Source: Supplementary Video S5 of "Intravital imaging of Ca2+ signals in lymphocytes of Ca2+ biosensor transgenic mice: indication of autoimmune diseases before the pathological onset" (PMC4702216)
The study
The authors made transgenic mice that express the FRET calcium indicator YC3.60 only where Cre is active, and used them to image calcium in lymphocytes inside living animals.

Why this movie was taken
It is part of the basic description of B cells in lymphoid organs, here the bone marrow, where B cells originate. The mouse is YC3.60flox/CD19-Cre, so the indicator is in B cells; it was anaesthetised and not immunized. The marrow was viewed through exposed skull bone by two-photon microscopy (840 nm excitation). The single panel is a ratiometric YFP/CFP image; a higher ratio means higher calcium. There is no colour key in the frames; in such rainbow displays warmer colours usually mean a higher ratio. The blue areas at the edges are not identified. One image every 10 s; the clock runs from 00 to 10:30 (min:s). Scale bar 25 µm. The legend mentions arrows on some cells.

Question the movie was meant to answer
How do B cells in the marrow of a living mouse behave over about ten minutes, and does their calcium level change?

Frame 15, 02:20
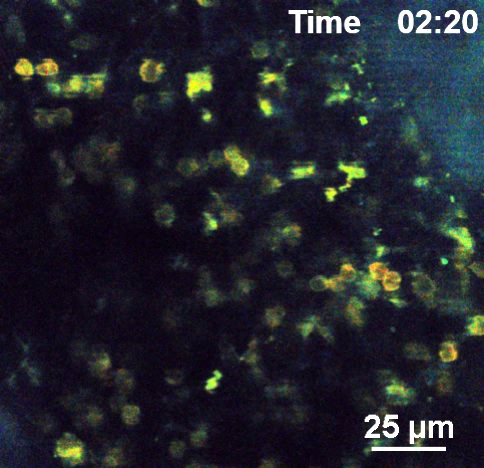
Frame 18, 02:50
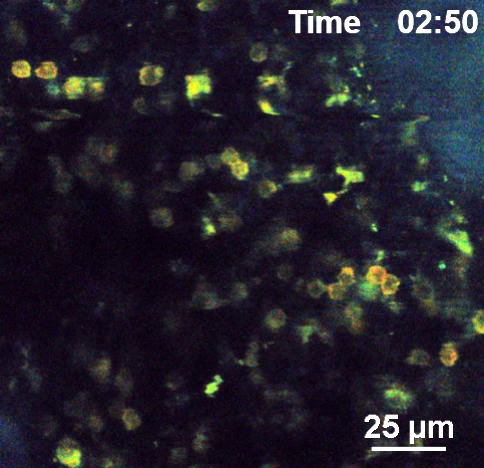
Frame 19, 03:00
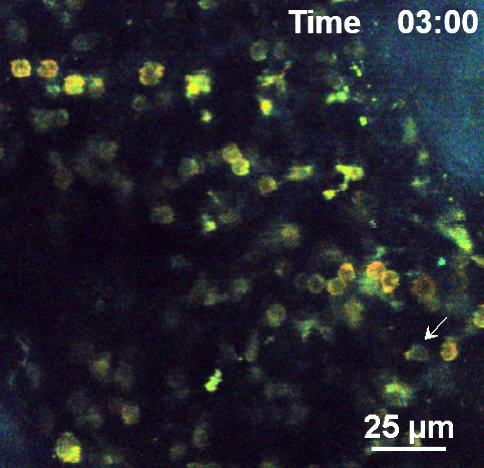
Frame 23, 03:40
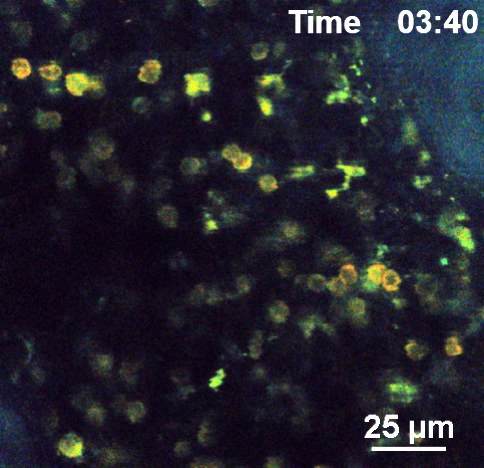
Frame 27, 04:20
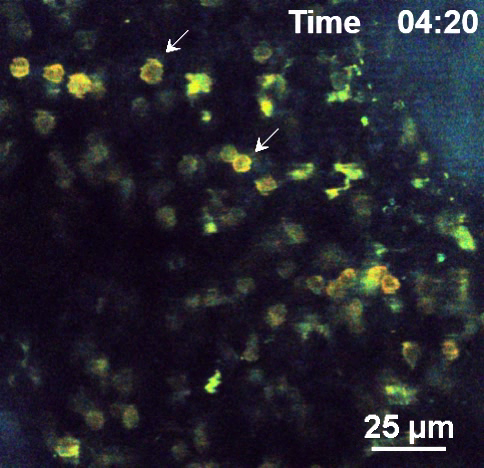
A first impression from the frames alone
Calcium transients bunch into about 40 s, just after a tissue-motion frame. Seen: frame 18 (02:50) has scan streaks at one level, indicating tissue motion. At least four events in unconnected cells follow between 03:00 and 03:30: the large outline (03:00), a deep faint cell (03:10), the teardrop cell (03:20) and the faint pair (03:30). Two more look possible and are not in my notes: a small high-ratio spot at the field edge beside the time label at 03:10, and a dim high-ratio cell beyond the cluster at 03:30. Most other 40 s windows hold none to two events. Another streaked frame (34, 05:30) is also followed by events at 05:40 and 05:50, although cells had been firing just before it. Inference: single-cell pulses may share a weak field-wide bias, such as a pressure or flow change, mechanosensitive entry or a soluble cue, rather than being fully independent. Chance, or cells moving briefly through focus after the motion, could also explain it. The streak at 08:00 was not followed quickly by a burst, which counts against a simple rule.

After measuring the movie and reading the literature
Marrow B-cell calcium flashes: burst probably chance
In one movie of mouse bone marrow, five B cells flashed with calcium within 40 seconds of a tissue jolt, but that many is not clearly beyond chance, most other jolts were not followed by a burst, and one of the five cells was already flashing before the jolt.

B cells in the calvarial marrow of this unimmunised mouse mostly hold a steady calcium level, and now and then one flashes for one to three frames. The first reader saw several flashes crowd into 03:00-03:30, straight after a frame with motion streaks, and wondered whether a mechanical or flow cue primes the field. That cause cannot be tested here: there are no raw channels, no depth stacks and no breathing or pressure record.

The ingredients are largely real. Frame 18 is the most displaced frame by correlation. After removing colour flicker, a detector with no opposite-sign peaks at its strict threshold finds three of the six named cells; a fourth is just below threshold, a fifth near noise, and the sixth does not stand out. Focus is an unlikely source: overall brightness is flat and hue recovers while the cells stay visible, although some cells did change brightness across the jolt. The paper's own trace contains the teardrop peak near 3:20.

The bunching is fragile. For the densest 40 s window the strict list (11 events) gives P=0.66, a list with weaker cells (14) about 0.05, a looser one (21) 0.27, and a generous hand-made one (22) 0.012. The result turns on which dim cells are admitted. The faint pair had already flashed at 00:30, 00:50 and 01:50, so it is a repeater, not a cell woken by the jolt.

The motion link is weaker. Jolts at frames 47, 59, 61 and 56 were followed by no events, frame 44 by one, and frame 34 by two amid ongoing activity. With motion frames chosen by measurement, P is 0.125 or 0.30; only frame 18 alone, picked after the fact, looks significant. In the Peyer's patch movie a larger excursion gave false detections of both signs while it lasted, then an ordinary 40 s. One arrowed cell did flash just afterwards, but it had also flashed before. Spleen movies hardly move and cannot test the link; flashes in the two tested are not bunched.

What remains is a hint that 03:00-06:00 is busier than the rest: post hoc, few cells, one field. The paper reports transients in about 5% of cells and plots three, without timing between cells. T cells respond to shear or a Piezo1 activator in vitro, so the mechanism is conceivable, but nothing here supports it. Verdict: probably ordinary single-cell flashes and a coincidental jolt. Raw CFP and YFP from the three mice, with respiratory recording, would settle it.

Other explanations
1. Mechanically or flow-triggered calcium entry (about 5%). For: order in time, five separate cells, T-cell precedent in vitro. Against: 0 events after jolts 47, 59, 61 and 56; no excess after S3's excursion; median hue of cell pixels did not rise (-0.154 at frame 18, -0.162 to -0.155 in frames 19-23).
2. Slow field-wide active period at about 03:00-06:00 unrelated to motion (about 15%). For: 11 of 14 or 15 of 22 events in frames 19-36. Against: 12 of 21 in the loose list (P 0.07-0.10), post-hoc window, few repeat-firing cells, one field; not seen as bunching in S7 or S8.
3. Focus or motion artefact making the burst (about 5%). For: the teardrop brightens (62, 76, 109) and changes shape, the deep cell brightens 37 to 49; S3 shows many false detections during its excursion, of both signs (26 v 22). Against: S5 events come 10-40 s after the jolt, when registration is back to sub-pixel; mean cell-pixel intensity is flat (113-117); intensity change across the jolt (SD 0.28) is above five of six control intervals (0.12-0.22) but below the sixth (0.53), so some cells did change depth; at Z>6 there are no opposite-sign peaks, unlike a focus artefact; the authors' ratio trace has the teardrop peak.
4. Display flicker: field-wide, normalised, and gives no local one-sided peaks.

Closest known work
PMC4702216 (source, opened): same movie; single-cell transients, no bunching or jolt link. It is the nearest paper.
PMC8060033 (YellowCaB FRET mouse, opened at passages): fluctuating calcium in individual B cells in vivo, tied to sequential contacts. Same: intermittent single-cell B-cell calcium. Differs: lymph node germinal-centre B cells, immunised; no synchrony or motion claim in the passages read.
PMC5747524 (Salsa6f, opened at passages): T-cell transients in steady-state lymph node, asynchronous TCR oscillations, calcium rises with solution-exchange shear and Yoda1. Differs: T cells, shear test in vitro.
PMC8904069 (fluid shear, T-cell Piezo1): seen in the listing only, not opened.
No marrow B-cell burst linked to tissue motion was found in the searches. What would be new is only the timing between cells, and that is not established.

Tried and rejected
Raw red minus green: swamped by colour flicker. Hue with spatially pooled noise: edges near bone gave more opposite-sign than redward peaks; replaced by per-pixel temporal noise. That detector failed in S7 and S3, where opposite-sign peaks outnumbered redward ones; a red-fraction detector with sign control was used there (S8 57 v 4, S7 70 v 19, S3 50 v 11). In S3 its post-excursion sensitivity is limited: at low thresholds both signs are equally common, though it does pick up the author-arrowed cell near 02:40. Field-wide hue shift after the jolt: none. Step change of focus at frame 18: before/after dissimilarity (0.0255) like other times.

